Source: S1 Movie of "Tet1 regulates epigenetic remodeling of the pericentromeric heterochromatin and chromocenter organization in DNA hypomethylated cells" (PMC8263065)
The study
The authors use mouse embryonic stem cells (ESCs) with genetically reduced DNA methylation to study how pericentromeric heterochromatin (PCH) is organised in the nucleus. In interphase, PCH from different chromosomes gathers into foci called chromocenters.

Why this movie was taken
Most of the study uses fixed, immunostained nuclei; this is live imaging of chromocenters. The cells are Dnmt1-knockout ESCs, which lack the maintenance DNA methyltransferase, and stably express HP1γ tagged with the fluorescent protein hKO1 (red). The tagged HP1γ localises to PCH, so bright red spots mark chromocenters. No drug treatment is mentioned. Single panel: a 3D reconstruction from spinning-disk confocal imaging (100x oil lens), in a box with axes in µm, about 14 µm along Y. The methods give one image every 2 min; the printed clock, read as h:mm:ss, runs from 0:00:00 to 0:48:00. Scale bar 3 µm.

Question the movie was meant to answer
How do the chromocenters behave over time in living Dnmt1-knockout ESCs, in position, shape, size and number?

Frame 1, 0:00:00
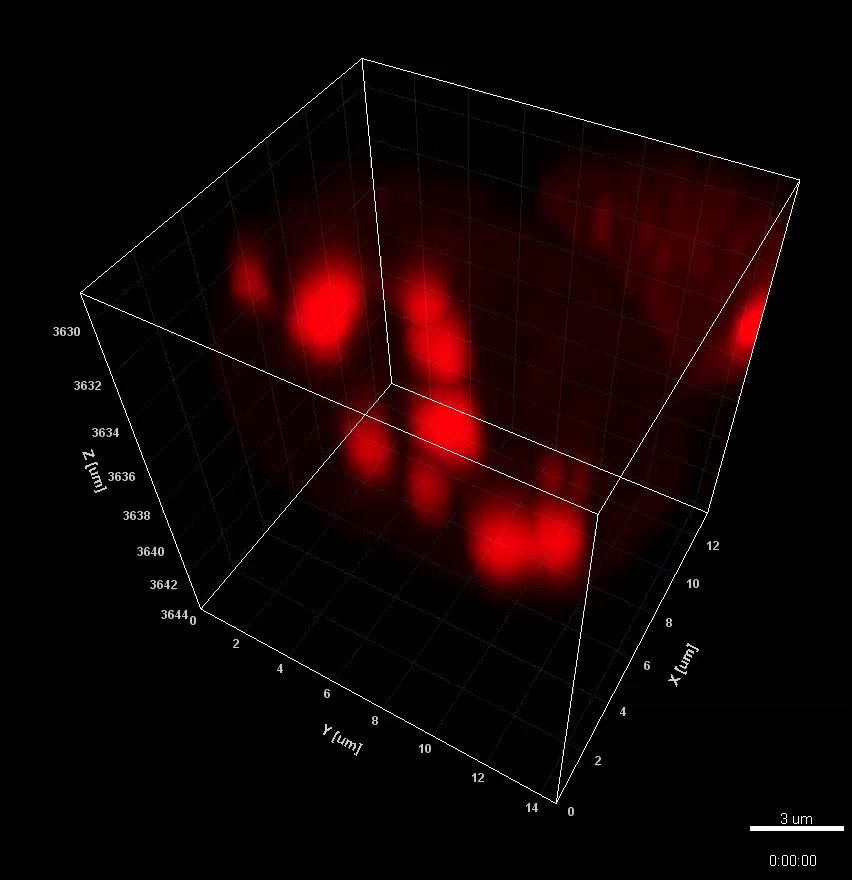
This is an interphase ES cell nucleus whose pericentromeric heterochromatin is gathered into about ten chromocenters, marked by hKO1-HP1γ. Mouse chromosomes carry long arrays of major satellite repeats beside their centromeres. From other work, these arrays bear H3K9me3, which HP1 proteins bind through their chromodomain, and HP1 dimers and partner proteins can help hold the repeats together. With about 40 chromosomes in a diploid mouse cell, ten or so foci imply that most contain arrays from several chromosomes. Normally DNMT1 copies CpG methylation onto newly replicated satellite DNA. These cells lack it, yet HP1γ still concentrates in the foci, so its recruitment here does not require DNMT1.

The chromocenters are unequal. A few are large and bright, probably holding more satellite chromatin, while others are small and dim. Three lie in a chain, the upper two touching, and two large ones abut near the nuclear edge with a bridge of signal between them. These could be merging, separating or merely neighbours; axial blur can also make close foci seem joined. Weak nucleoplasmic HP1γ outlines the nucleus, and part of a neighbouring one enters the far corner. The movie will test whether hypomethylated chromocenters stay put and separate, or move, deform, fuse or split.

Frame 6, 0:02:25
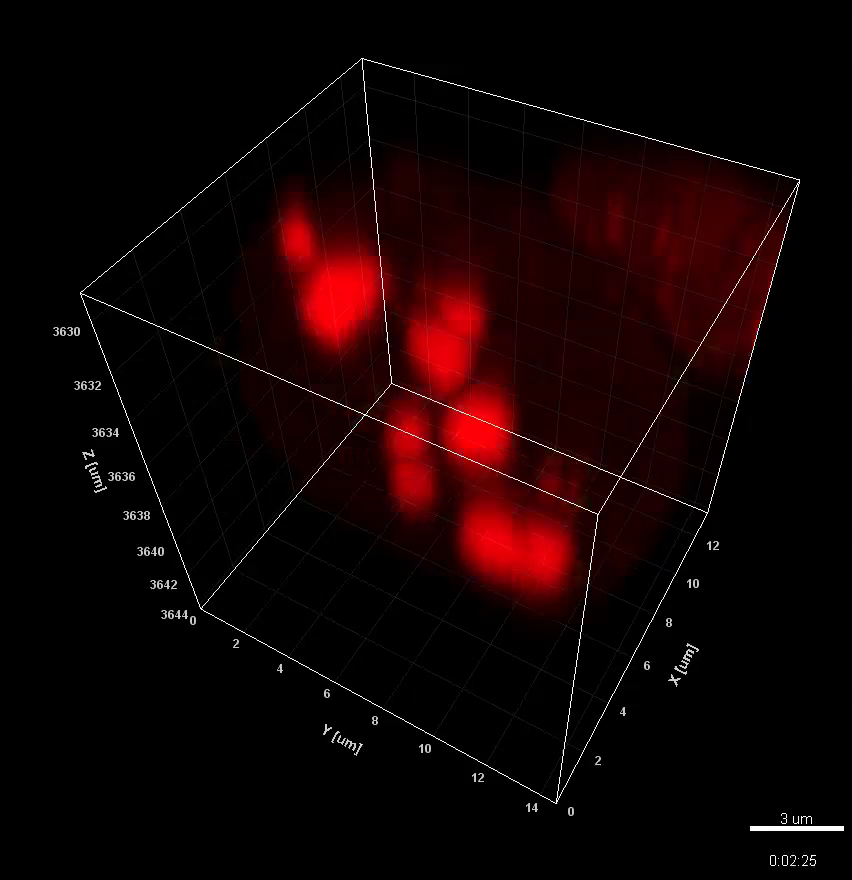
The nucleus has probably turned within the cell, carrying its chromocenters with it. The foci on one side of the nucleus shifted in the opposite direction to those on the other, the nuclear outline moved too, and the abutting pair near the edge tilted while staying joined. Displacements reach about 1-2 µm within one imaging step, large for chromatin diffusing on its own. In other cells, cytoskeletal forces acting through the nuclear envelope rotate nuclei. The neighbouring nucleus's bright focus also leaves the box, so cell movement may contribute.

Rotation in depth could explain much of the regrouping. The small peripheral focus now lies close to its large neighbour, the two dim foci have become adjacent, and the chain has bent, with its touching upper pair still in contact. Some independent chromocenter movement is possible, but cannot be separated from rotation here. About ten foci remain, with no clear fusion or split; the new neighbours may simply overlap in this view.

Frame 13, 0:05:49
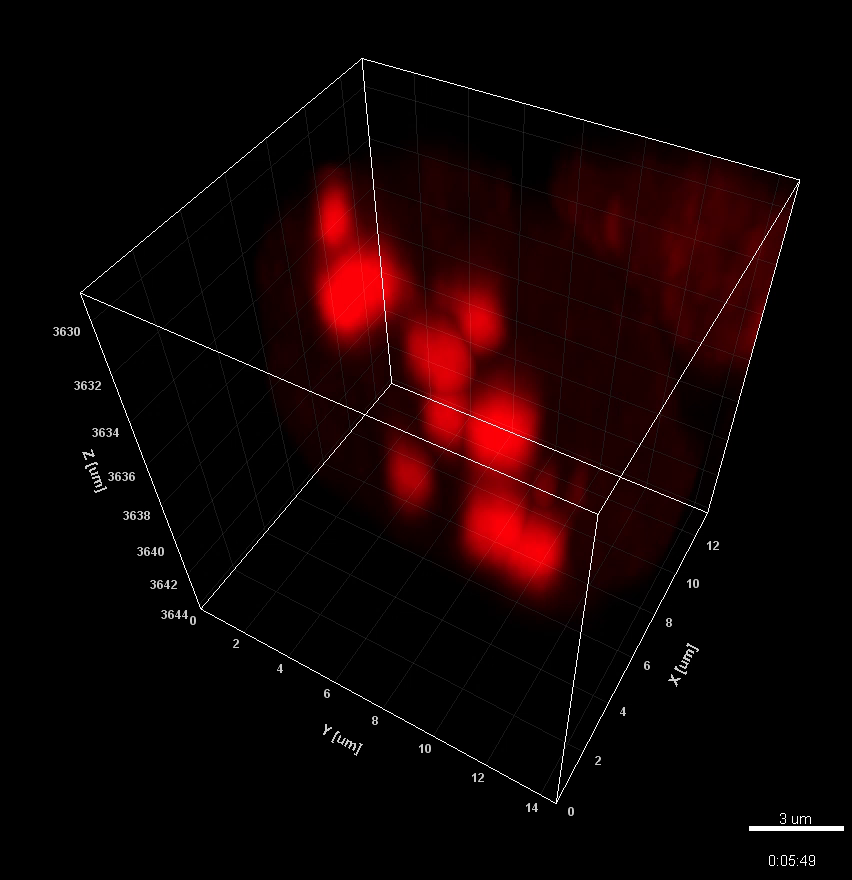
The chromocenters change neighbours again but keep their separate identities, so proximity alone is not leading to fusion here. The two dim foci have parted: one moved just over 1 µm in a single imaging step to lie against the chain, while its former partner barely moved. Their earlier adjacency was therefore overlap in this view or a loose, reversible contact. The touching upper pair of the chain has also opened slightly, with a darker gap now between the two.

The nuclear outline shifted the same way as several foci, so continued nuclear drift and rotation probably carries much of this motion. Foci at different depths would then move unequally in this view, though local chromatin movement could add to it. The abutting pair near the edge tilts further but stays bridged, suggesting a more stable association than the others, if the bridge is real. About ten foci persist, without a convincing merger or split.

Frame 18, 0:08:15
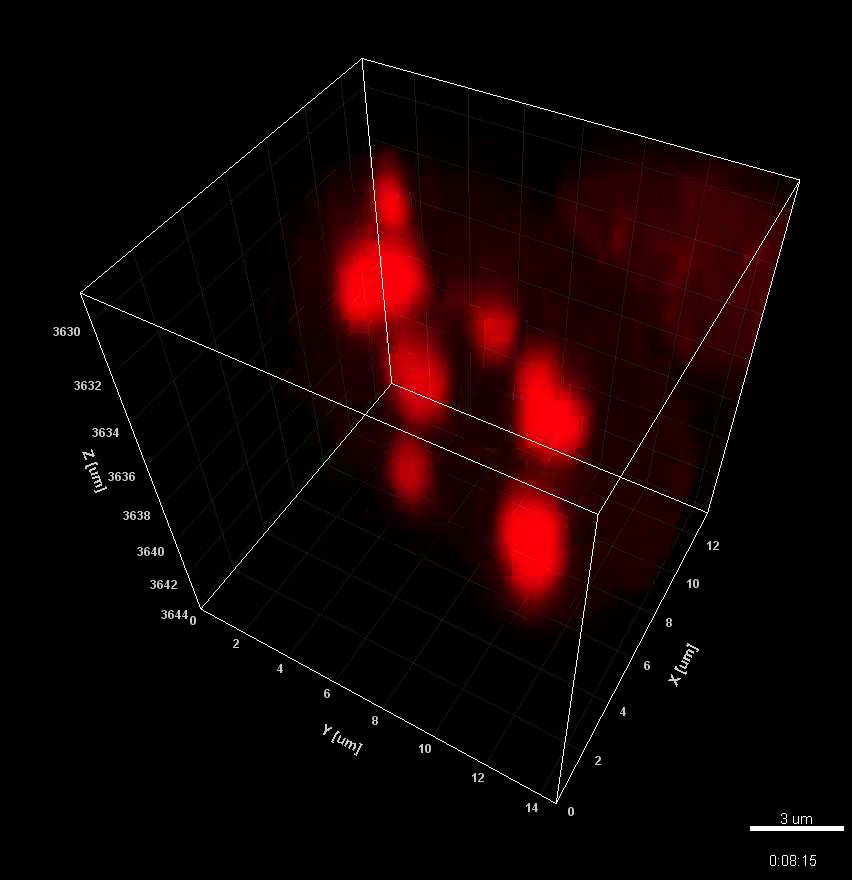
The chromocenters have regrouped into fewer resolvable bodies, with two possible mergers, but continued nuclear rotation remains the simplest explanation. The large peripheral focus shifts one way while the dimmer focus from the chain moves the opposite way, as expected if they lie on different sides of a turning axis. The chain's upper pair is now clearly apart, nearly 3 µm between centres in this view, so their contact was not lasting.

The mobile dim focus has swung about 3 µm and joins the chain's large bright chromocenter in one lobed body. It kept close to that neighbour while changing sides, which could be attachment or overlap. The tilting abutting pair now appears as one oval: its members may have coalesced, or one may simply lie behind the other. Fusion would require HP1-coated satellite arrays to merge and round up, and should persist as the nucleus turns further; overlap should reopen. About seven bodies are now resolved, but that does not yet show a real fall in number.

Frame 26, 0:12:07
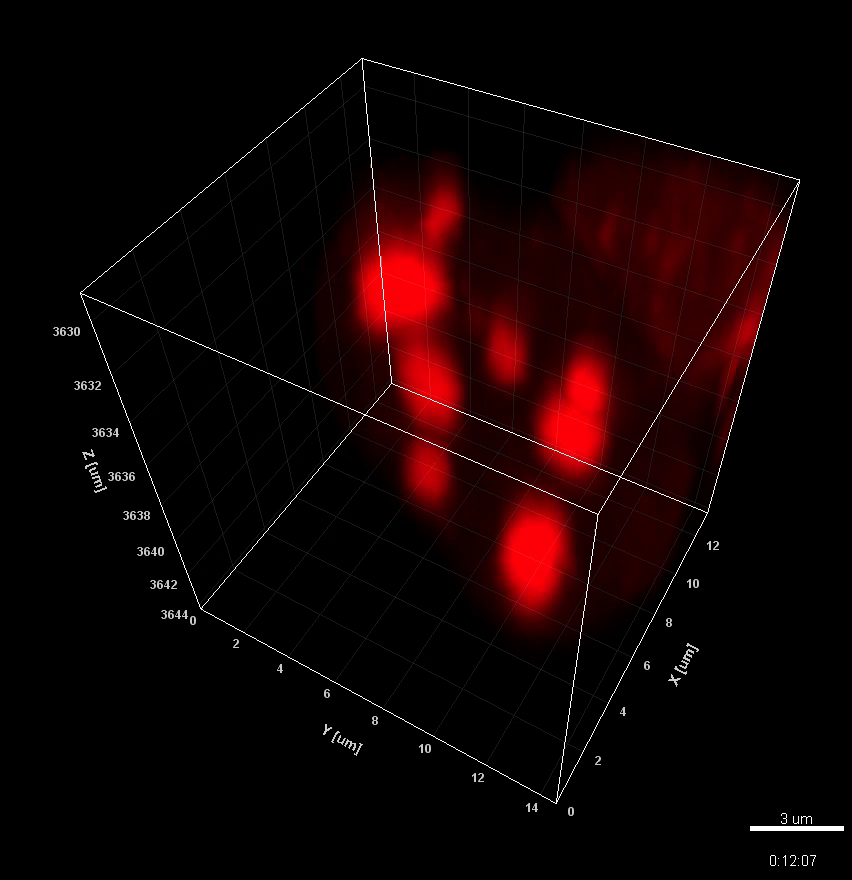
The two possible mergers now look different: one pair remains distinct, while the other still reads as a single chromocenter. In the lobed body, the smaller focus has swung around its large neighbour and shows its own rounded edge, so the HP1γ-coated arrays have not coalesced. Staying together through this turn makes attachment likelier than chance overlap, though depth could still mislead. The oval near the nuclear edge, formerly the abutting pair, is slightly shorter and rounder, as expected if its members fused, but it barely moved, so this is a weak test of overlap.

The nucleus was fairly steady at first, then shifted at the latest imaging step. Most foci move with its outline, but the outermost small focus travels about 1.5 µm, swinging around its large neighbour in the same sense as the lobed pair. That shared turn favours further nuclear rotation plus drift over independent chromatin movement. Seven bodies persist, one clearly double, with no sign of a new split.

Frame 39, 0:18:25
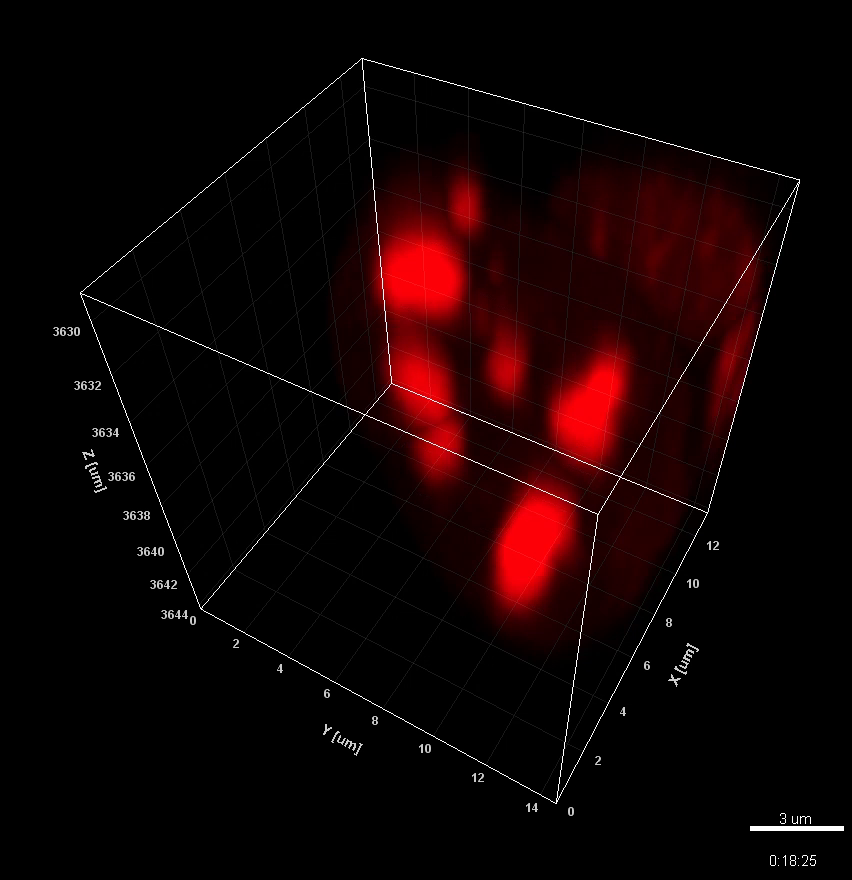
The chromocenters rearrange while keeping their number, and the first candidate fusion now looks less secure. By about 0:14 the outermost small focus slips back almost 1 µm to settle against its large neighbour, while most others move little. In the next image, at about 0:16, it swings out again by almost 2 µm and separates, several foci and the nuclear outline shifting with it. The nucleus has therefore probably hesitated or turned back a few degrees, then resumed turning in its earlier sense, by roughly 15°.

The lobed pair lost its dividing line in that larger step and became one tapered body. The HP1γ-coated arrays may be starting to coalesce, but the pair has not rounded up, and a new viewing angle or saturated signal could hide the boundary. By contrast, the oval near the nuclear edge has lengthened, tilted and gained a shoulder, so its two members may have remained distinct behind its smooth outline, though a fused body could also stretch or turn. The chain's lower two foci draw closer, yet a notch still divides them. Seven main bodies persist, without a clear split.

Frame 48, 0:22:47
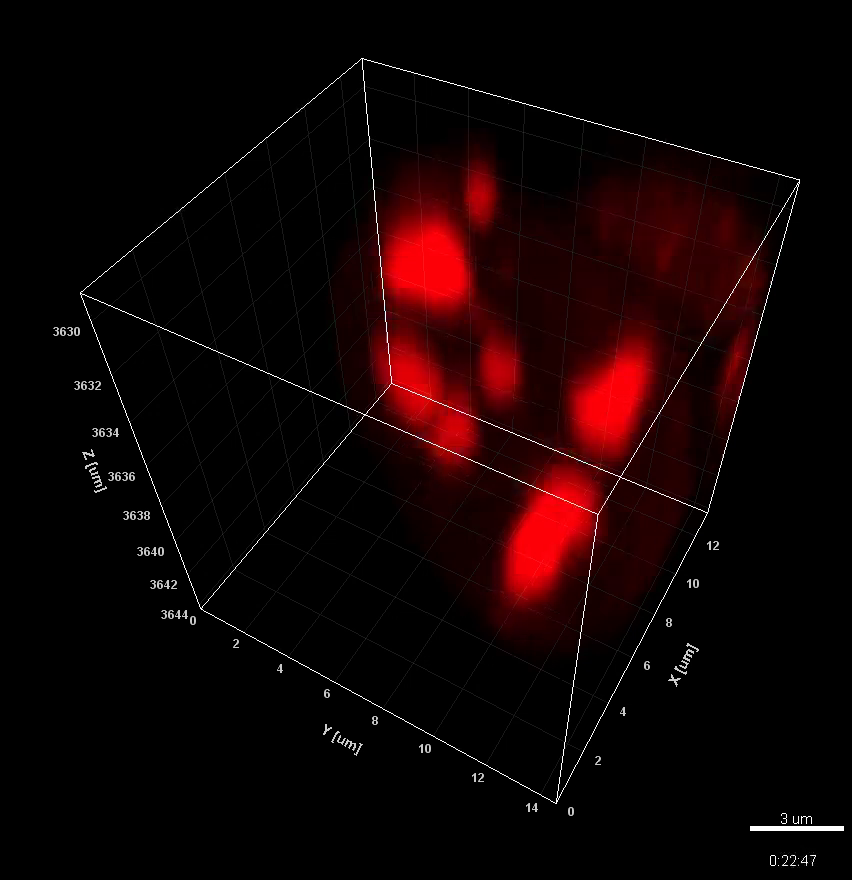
The nucleus keeps turning slowly in the same sense and drifting a little, while its seven main chromocenters hold their number and general arrangement. Most foci move less than 1 µm, in two similar shifts about two minutes apart, each fitting a turn of roughly 6°. In the second, the left-hand chain focus moves against the large peripheral focus and the two elongated bodies, as a slight turn would produce. The chain's lower two foci swing about each other with their spacing nearly unchanged and the notch still visible, so they may be tethered or simply carried by that turn; they have not merged.

The two possible fusions diverge further. The tapered body becomes broader and smoother, with no dividing line reappearing, as expected if its HP1γ-coated arrays are slowly coalescing, though it remains elongated and its angle has changed. The oval near the nuclear edge lengthens, and its shoulder now looks like a second lobe. Its two members have therefore probably stayed distinct but attached, rather than fused and then split.

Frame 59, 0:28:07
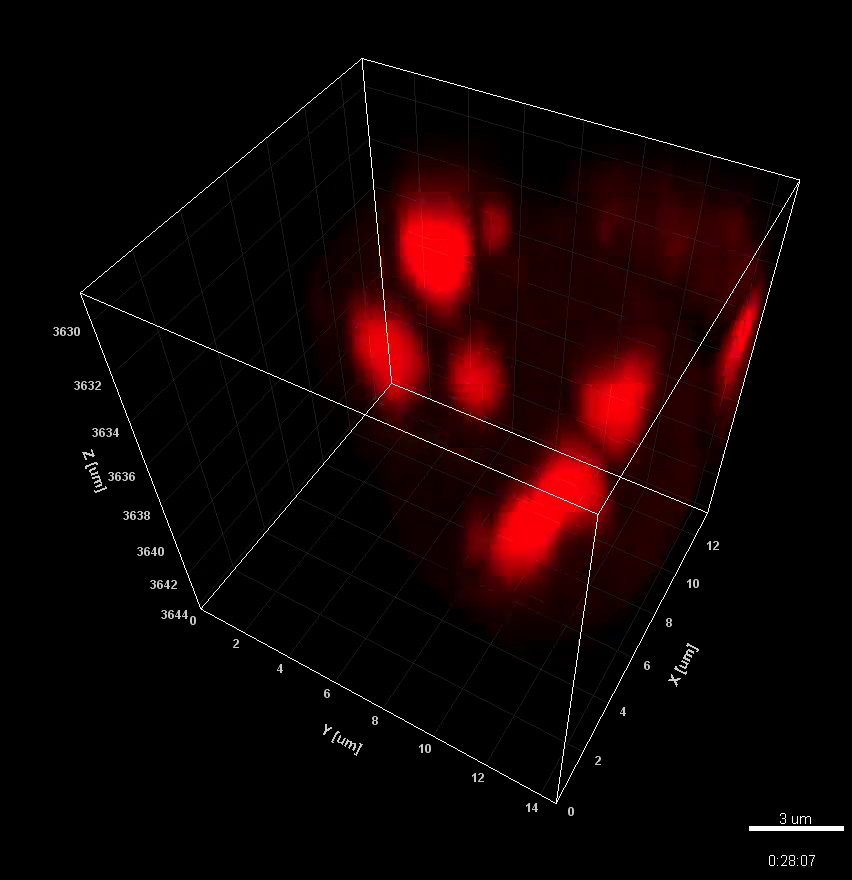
The chromocenters appear to exchange partners as the nucleus keeps turning, producing a new candidate merger in the chain. The chain's lowest focus leaves its left-hand neighbour, the two ending about 3 µm apart in this view, so the tether suggested earlier now looks unlikely. Over successive images it meets the small focus on its other side, and in the last step the two become one rounded HP1γ body. This is probably alignment rather than coalescence: if the foci have so far turned together as one solid nucleus, their paths place these two some 5-6 µm apart, mostly in depth. The large peripheral focus, its small satellite and the left-hand focus also shift in that step, as renewed rotation would produce.

The long body near the nuclear edge tilts further and shows a clearer bend between its two lobes, supporting attached chromocenters over complete fusion. A dim focus appears beside it from about 0:26. It could have budded off, but more likely turned out from behind its brighter neighbour. The count is therefore still about seven, but this need not mean the same seven bodies.

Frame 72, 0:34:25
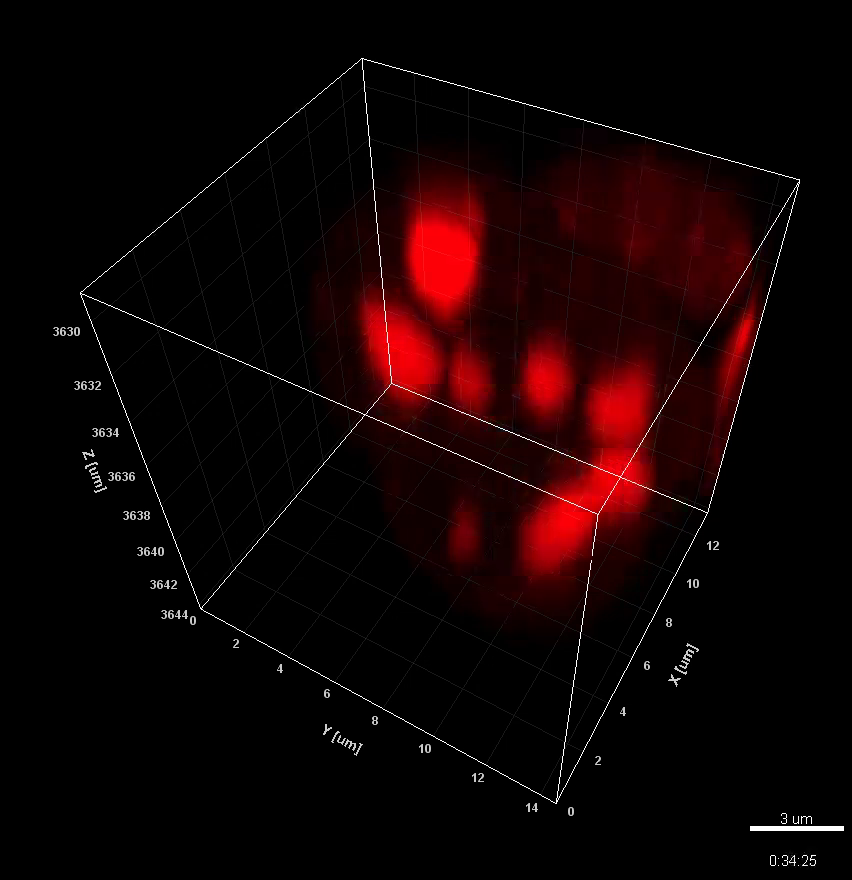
The latest candidate merger comes apart, so the two chain chromocenters had not stably fused. Their rounded body broadens by 0:30, shows two lobes by 0:32:29, and ends as separate foci about 2.3 µm apart in this view. The brighter focus makes most of the move, continuing in the direction that first carried it into the pair, while the dimmer one barely shifts. It has probably passed its partner at a different depth. Meanwhile the small satellite slides against the large peripheral focus and is lost in its glow, again probably alignment. These opposing shifts suggest further nuclear turning.

The dim focus beside the long body now stands clear of it. The long body stretches, and a narrower neck separates its lobes, as expected for two attached chromocenters, although stretching or partial separation is possible. Its far lobe now abuts the tapered body, which has become compact with a single peak. If the nucleus turned as one solid body, the smaller member of that tapered pair should stand about 2 µm or more from its partner by now, and no such focus is seen. These two have therefore probably drawn together, though saturated signal earlier keeps coalescence unproven. About seven bodies remain resolvable, without a confirmed fusion or split.

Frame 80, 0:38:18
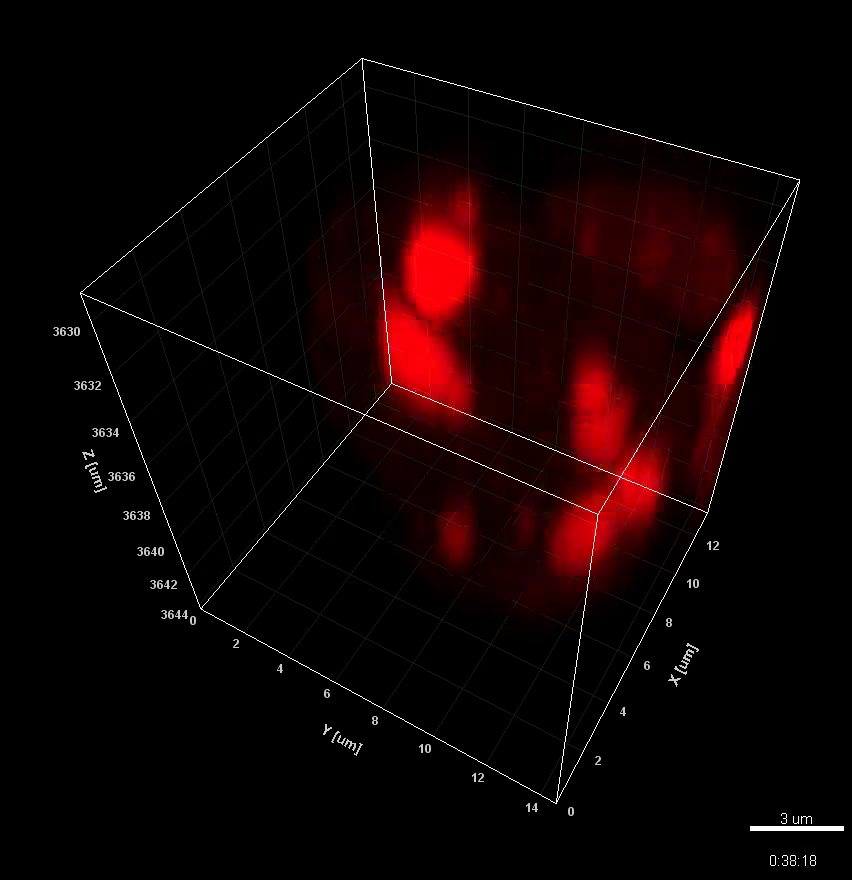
The chromocenters shift slightly by about 0:36:20, then rearrange more strongly by 0:38:18, as the nucleus turns on by roughly 6° and then 15°. The brighter focus that left the chain moves about 1.5 µm in all to meet the tapered body, which shifts slightly the other way in the last step. They form one elongated HP1γ body, but two lobes and a notch remain, so this is contact or overlap, not demonstrated fusion. The chain's dim focus likewise closes on its left-hand neighbour, leaving only a dimmer shoulder.

These opposing shifts again fit a nuclear turn, although independent chromatin movement could contribute. The small satellite re-emerges beyond the large peripheral focus, supporting the earlier reading that it was hidden rather than absorbed. In the long body, a sharper constriction now separates the two lobes, strengthening the case for two distinct chromocenters that are probably attached. A very faint focus appears beside its near lobe; it could have split off, but may simply have turned into view. Fewer separate bodies therefore still does not mean fewer chromocenters.

